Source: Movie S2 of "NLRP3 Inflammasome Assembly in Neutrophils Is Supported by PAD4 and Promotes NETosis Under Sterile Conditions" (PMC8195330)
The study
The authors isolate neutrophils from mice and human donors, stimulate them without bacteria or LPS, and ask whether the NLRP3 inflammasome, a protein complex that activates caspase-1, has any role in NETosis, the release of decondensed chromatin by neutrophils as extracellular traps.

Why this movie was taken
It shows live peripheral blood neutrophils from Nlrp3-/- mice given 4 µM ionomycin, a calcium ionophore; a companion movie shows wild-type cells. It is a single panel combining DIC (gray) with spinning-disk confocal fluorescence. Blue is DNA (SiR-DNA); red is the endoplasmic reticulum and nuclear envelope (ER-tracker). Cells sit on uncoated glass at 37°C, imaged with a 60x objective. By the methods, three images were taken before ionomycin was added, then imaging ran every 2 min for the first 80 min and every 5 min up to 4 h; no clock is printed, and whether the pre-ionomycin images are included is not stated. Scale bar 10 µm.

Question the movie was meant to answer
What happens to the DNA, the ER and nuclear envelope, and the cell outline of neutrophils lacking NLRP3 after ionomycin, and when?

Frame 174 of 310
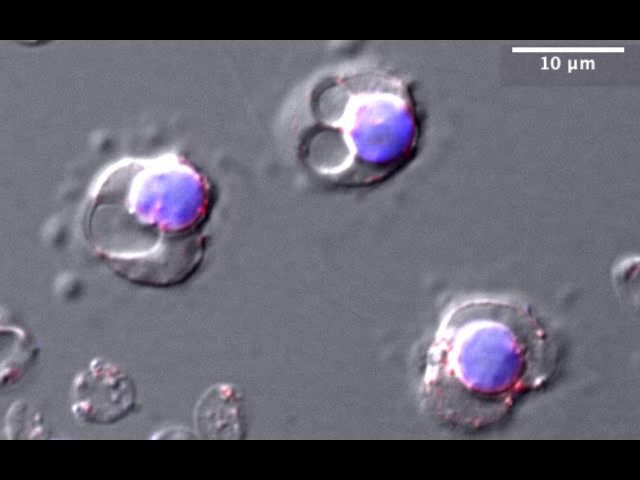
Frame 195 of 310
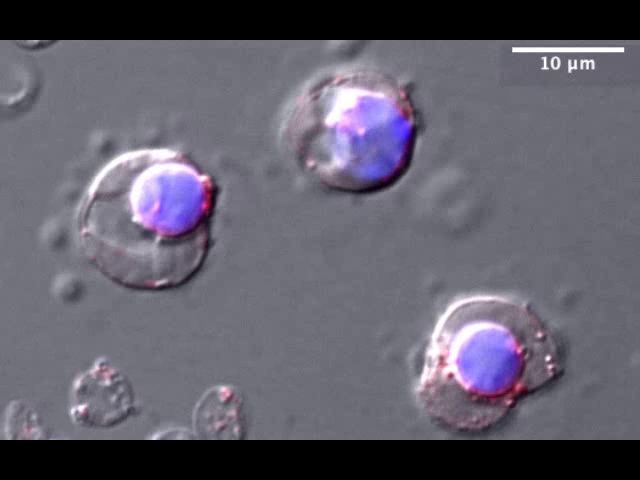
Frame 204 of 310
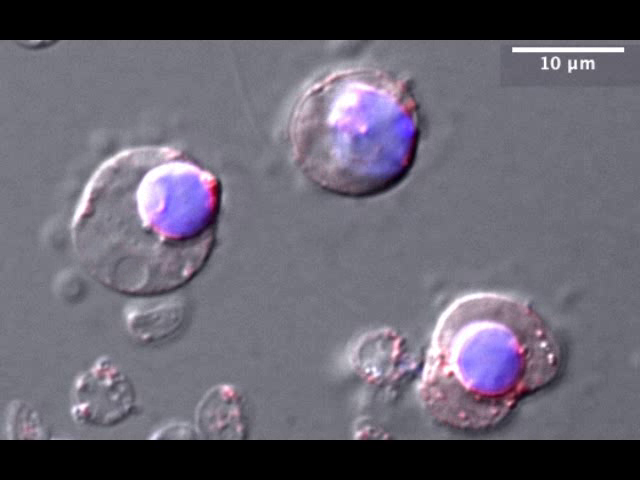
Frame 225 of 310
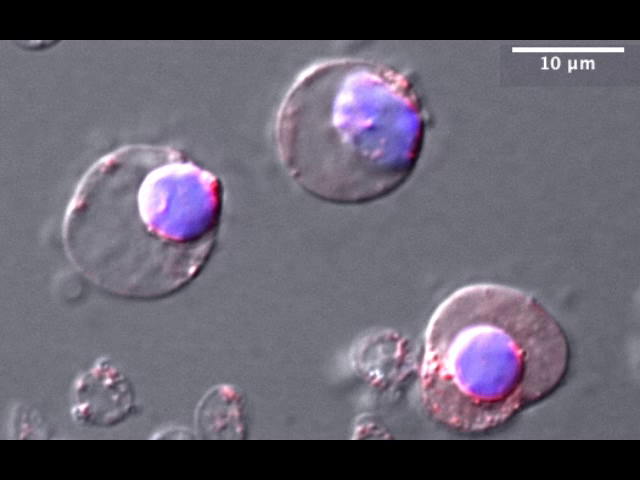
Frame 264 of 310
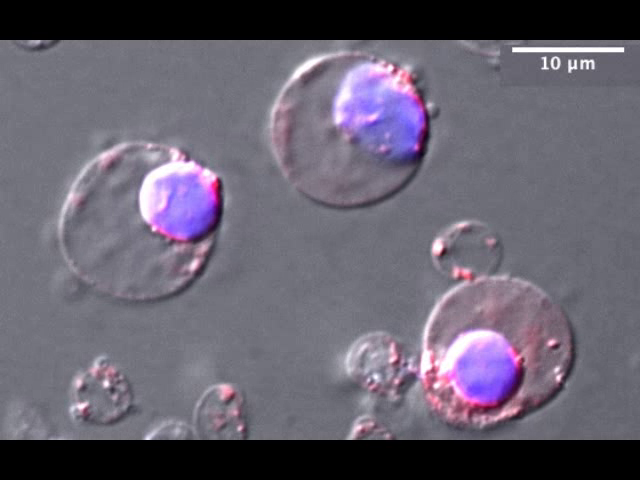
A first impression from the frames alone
Chromatin expands abruptly, then draws back and stalls inside an intact cell outline. Seen: the upper nucleus is round and smooth at frame 182. By 191 it is a larger, paler, angular DNA mass reaching into the space beside the vacuoles. After 204 its fringe draws back, and it then stays confined while the cell widens around it. An ER-tracker spot that sat at the vacuole-facing edge of the nucleus at 182 lies inside the DNA mass from 191 to 204, as if chromatin moved past a fixed envelope landmark on that side. Established: in other NETosis work, chromatin keeps swelling to the plasma membrane once released. Inference: a local envelope opening or blister on the vacuole side that does not propagate, or chromatin too condensed to keep expanding. Such an arrested state is not explained by the background and could be the step that differs between genotypes, but it is one cell.

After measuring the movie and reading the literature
A burst nucleus stalls inside one cell
In 1 of 3 filmed neutrophils lacking NLRP3 the nucleus burst open on one side within a single time step, but its DNA then stopped spreading and shifted aside instead of filling the swelling cell, whereas both wild-type nuclei that burst in the same way went on to fill most or all of their cells.

Neutrophils given a calcium ionophore round up their lobed nucleus, open its envelope, let chromatin fill the cell and may then spill it. Did one Nlrp3-/- cell stop midway?

What cannot be tested here comes first: there is no lamin or soluble nuclear marker, no z-stack, and only one Nlrp3-/- cell that burst. A hole, a volume change and a role for NLRP3 are therefore inferences. One test I could run came out against part of the claim. The 'draw-back' is 2.5 um of lost reach on the vacuole side, but the mass itself moves about 2 um, and the two unburst nuclei beside it also shift 1.3-1.5 um as their cells swell. Displacement explains much of it; perhaps half of the early retreat is change of shape.

The burst is solid. Between two consecutive images the DNA area rises from 23 to 38 um2, reaching 45, while the other two nuclei barely change. The closed ER-tracker ring opens in that image: rim signal falls by more than half on the southwest and persists on the east. Red haze enters the cytoplasm from the same image. I read this as one-sided envelope rupture. The first reader's ER landmark does not carry that inference, because the conspicuous spot already projected inside the nucleus.

The stall also holds. DNA area stays at 40-50 um2 to the end while the cell grows from 147 to 190 um2 with no visible break in its outline.

In wild type, 2 of 3 nuclei burst with the same jump. The lower right grows from 95 to 192 um2 and spills; the left fills most of its cell without visible spilling. Neither loses more than 0.3 um of reach in any direction after burst. But the left one first paused at 50-65 um2 over frames 126-190, so a pause is not peculiar to the mutant. Ballooning alone does not explain the stall: the wild-type lower-right cell had ballooned before its nucleus burst, and its chromatin still spread.

The paper plots 'nuclear burst' at about 36% in Nlrp3-/- and 60% in wild-type cells, and NETs at about 3% and 13%. Burst without release is thus already implied, and common in both. Its text places most mutant arrest earlier, at rounding. What follows burst is not described in what I examined. The nearest outside paper opened says expansion cannot be stopped once started, with PMA in human cells. The key ionomycin imaging study could not be opened.

Verdict: burst and stall are confirmed in one cell, active recoil is not shown, and a role for NLRP3 after burst is untested. A modest new case of a known kind; scoring chromatin fate after burst in the existing fields of both genotypes would be the first test.

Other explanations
1. Flattening, rotation or focal change with no volume change: about 10%. For: one plane; displacement is real. Against: the red ring opens in the same step, neighbouring nuclei do not change, and the new area persists.
2. Intact nuclear blister: about 8%. For: no lamin marker. Against: no red rim on the bulge; ragged late boundary with red grains.
3. The 'draw-back' is ordinary displacement of the DNA mass during ballooning and vacuole collapse: about 65% as the main cause of the retreat; it explains the retreat, not the burst or the stall. For: swelling and haze over the same frames; the unburst nuclei shift by 1.3-1.5 um. Against it as the sole cause: the early retreat is about twice the centroid shift; 0 of 2 wild-type burst cells retreat although their centroids move 1.8 and 3.0 um.
4. A pause rather than an arrest: about 20%. For: the wild-type left cell paused over frames 126-190, then resumed. Against: the plateau here lasts to the end of the movie, in the 5-min part of the schedule.
5. Bleaching, threshold or display artefact: under 5% for the expansion, about 10% for the retreat, which gives the same drop at a relative and a fixed threshold.
6. Sampling: the interval changes from 2 to 5 min near this image (about 80-105 min by the Methods), so 'abrupt' means within one step.

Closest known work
Nearest opened: PMC8195330 (source), same cells, counts nuclear burst and plasma-membrane rupture. Left as new: only the course after burst in one cell (one-sided opening, lasting stall, sideways shift).
PMC6138659 (passages read): human neutrophils with PMA; chromatin expands in minutes to the plasma membrane, a phase that 'cannot be stopped once it has started'. Same: fast expansion. Differs: here it does not fill the cell; other species and stimulus.
PMC11384698 (passages read): ionophore-treated human neutrophils lose nesprin-1 and LBR before release, with remnants. No post-burst stall in the passages read.
PMC6817590 (passages read): ionomycin decondensation needs PAD4 and calpain; inhibition blocks nuclear decondensation. Endpoint assays.
PMC10418979 (passages read): stages under A23187 or PMA in fixed cells.
PMC7132277 (Thiam 2020): could not be opened; the main ionomycin live-imaging study, so a match is not excluded.
PMC7200749: search result only.

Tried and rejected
Integrated SiR-DNA as a conservation test: rejected, DIC glare saturates pixels and hides blue. Maximum red as an ER-spot tracker: it jumped between structures, replaced by zoomed maps. Texture-based cell outline failed at frame 303; the gradient outline fails for several wild-type frames, so no wild-type outline area is used. Drift: shifts under 3 px. Focus or gain: neighbours did not jump. My earlier reading of the retreat as recoil onto the envelope: weakened by the unburst-nucleus control and withdrawn as the headline.

